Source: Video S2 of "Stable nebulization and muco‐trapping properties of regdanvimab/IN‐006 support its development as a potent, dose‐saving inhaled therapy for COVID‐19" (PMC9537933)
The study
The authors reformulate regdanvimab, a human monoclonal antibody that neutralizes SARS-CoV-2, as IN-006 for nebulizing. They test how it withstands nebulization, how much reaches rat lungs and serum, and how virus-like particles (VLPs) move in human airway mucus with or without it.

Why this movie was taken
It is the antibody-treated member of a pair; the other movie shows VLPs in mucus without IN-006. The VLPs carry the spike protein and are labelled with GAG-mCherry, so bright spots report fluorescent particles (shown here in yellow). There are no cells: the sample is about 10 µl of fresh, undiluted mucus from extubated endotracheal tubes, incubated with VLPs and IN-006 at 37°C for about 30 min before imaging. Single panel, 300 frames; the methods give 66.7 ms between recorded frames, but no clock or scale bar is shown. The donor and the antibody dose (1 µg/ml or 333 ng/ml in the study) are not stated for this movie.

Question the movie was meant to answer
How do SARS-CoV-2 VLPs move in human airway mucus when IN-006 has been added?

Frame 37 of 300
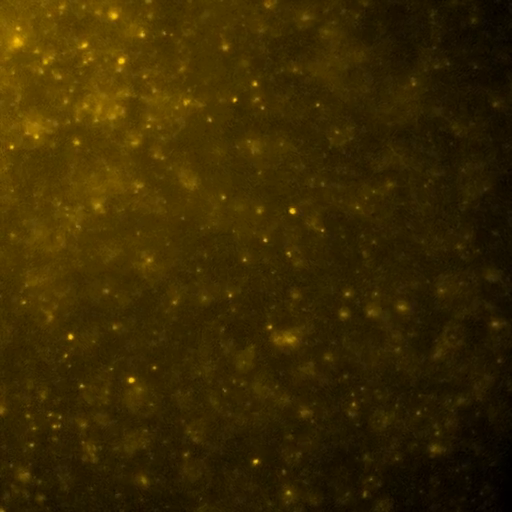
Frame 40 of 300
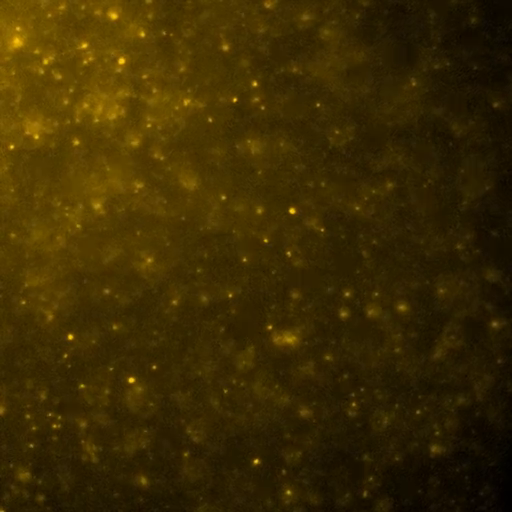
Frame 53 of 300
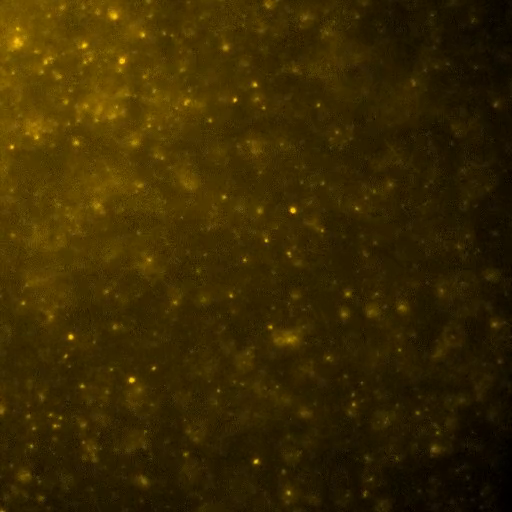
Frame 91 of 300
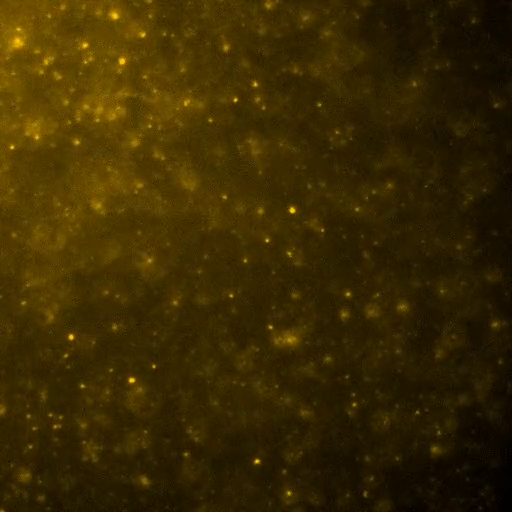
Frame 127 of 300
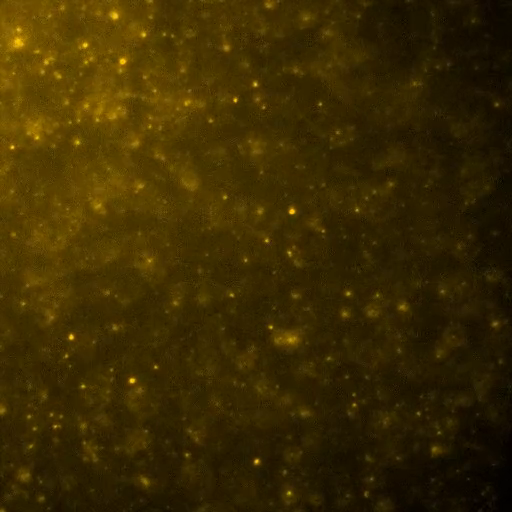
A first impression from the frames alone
A few faint VLPs diffuse past neighbours that do not move, in the same gel and with antibody present. Seen (frame-by-frame notes): single faint VLPs travel about two to three spot widths in small successive steps (about frames 40-75, 204-224 and 257-300) while bright VLPs beside them share only the slow drift. Established: a passive particle explores only the pores it fits through, and weak Fc-mucin bonds hold well only when many act on one particle. Inference: the roamers act as an internal control. Parts of this mesh are passable to some labelled particles, so uniformly tight pores cannot explain the hold. The roamers may lack spike, carry few IN-006 molecules, be smaller, or lie in wider pores. If spike-poor particles are the cause, the untrapped fraction measures VLP quality, not a limit of the antibody.

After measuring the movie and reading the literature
A few virus-like particles escape antibody trapping
In one movie of airway mucus treated with an antibody that holds virus-like particles in place, 18 of 447 well-tracked spots still wander over a few spot-widths while neighbours stay put, in line with the small untrapped fraction the paper already reports.

What cannot be tested comes first: with one colour, one antibody movie and no stated dose or donor, the cause of escape is out of reach.

What is seen is clear. In mucus treated with IN-006 nearly all spots are held, but 18 of 447 tracks of at least 20 frames wander. After drift correction the spots the first reader named move 8-13 px: (223,390) in frames 15-75, (340,280) in 204-222, (202,393) in 255-300 and (276,209) in 273-300. The nearest held spots, 12-16 px from their paths, have mean squared displacements at 8 frames of 0.25-0.58 px², against 6-30 px² for the roamers. Averaged over the 18, displacement rises nearly in proportion to time, to 25 px² at 20 frames against 0.43 for 170 held tracks. Single tracks vary: exponents run from 0.65 to 1.47.

An inverted-contrast control yields 4 mobile tracks of at least 20 frames, so about 4 of the 18 may be false; the residual control is cleaner, 2 against 103. Injected still spots are almost never called mobile and injected walkers usually are. Roamers come and go from focus, so one cannot be followed through the movie.

Without antibody, 94 of 116 tracks are mobile. The escapees are best read as the remnant of that normal mobility.

The interpretation is partly supported. Roamers pass held neighbours at 7-16 px in projection, so a mesh uniformly too tight for every particle cannot explain the hold. The inference is modest: depth is not resolved, pores vary widely and held spots may be larger. Dimness is no key: none of the 53 brightest tracks roams, but p=0.15, and of 278 tracks in the roamers' brightness range 17 roam, 214 are held and 47 are intermediate. Spike-poor particles are plausible, since spike and GAG-mCherry came from separate plasmids, but Fc glycans also set the untrapped remainder for RSV.

The paper plots this remainder, about 5% fast VLPs, without explaining it in the passages read. The measured share here depends on the cut, so no numerical match is claimed. The nearest known work, on herpes virions in cervicovaginal mucus, reports free and immobilized classes with few switches; no clean switch was found here among 10 flagged tracks.

One loose end remains: roamers are slower (0.16-0.65 px²/frame) than the median S1 track (0.90), though ranges overlap. Unmatched samples and selection are the likelier reasons. A matched-donor dose series with spike-negative VLPs would decide.

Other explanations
1. Wider or mucin-poor pores where roamers are (about 35%; may act together with the main cause). For: porcine tracheal mucus pores span 80-1500 nm. Against: roamers pass held spots at 7-16 px, and distance from roamers to held spots (median 19.1 px) matches random points (18.4 px). Depth is not resolved, so not excluded.
2. Roamers smaller, held spots larger or antibody-linked clusters (about 15%). For: 0 of 53 brightest tracks roam. Against: p=0.15, and 214 of 278 equally dim tracks are held.
3. Fluorescent debris or vesicles without spike (about 10%): one channel cannot exclude it.
4. Tracking hops, compression or drift: under 5% for the examples seen in montage, but up to about 4 of the 18 tracks by the inverted null.
5. Flow (under 5%): held neighbours do not move; net-direction resultant 0.28, n=18.

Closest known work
Nearest: PMC6764938 (opened, excerpts), HSV in cervicovaginal mucus with anti-HSV IgG. Same: freely diffusing and immobilized virions in one sample, free fraction falling with antibody, immobilized fraction levelling off above 0.333 ug/ml, few switches in 20 s. Differs: virus and mucus; free virions there keep the same diffusivity at all doses. 
PMC11256170 (opened, excerpts): same VLP type and airway mucus with an ACE2-Fc decoy, about 14-fold fewer fast movers. Differs: trapping molecule.
PMC10966576 (opened, excerpts): RSV in airway mucus, fast fraction 9.1% control, 3.3% and 0.4% with antibody of 30% and 60% G0F. Differs: remainder depends on Fc glycan, a further rival to VLP quality.
PMC3517622 (opened, excerpts): heterogeneous pores, mostly wider than virus. Differs: no trapping antibody.
Left as new: only the side-by-side examples in this movie, and the unproven slowness of its roamers.

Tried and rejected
Switching between held and roaming: 10 tracks flagged; all but one seen in montage at flagged times were steady roamers, blurred or elongated clusters, or spots near others; (251,349) shows a spot separating from another but identity is unclear. No clean switch among 10. 
Brightness as a rule: p=0.15, and most brightness-matched tracks are held. 
Roamers in emptier regions: no difference. 
Time-shuffling as a null: uninformative, as hopping between still spots makes many false movers (49 vs 39 raw, 164 vs 103 residual). 
Comparison with the paper's 5%: 18/447 looks similar but uses another cut; frame-weighted share is 1.4%, and at an assumed pixel size only 0.5% of tracks pass the paper's cut-off. Pixel size, dose and donor are not stated, so agreement in number is not claimed.

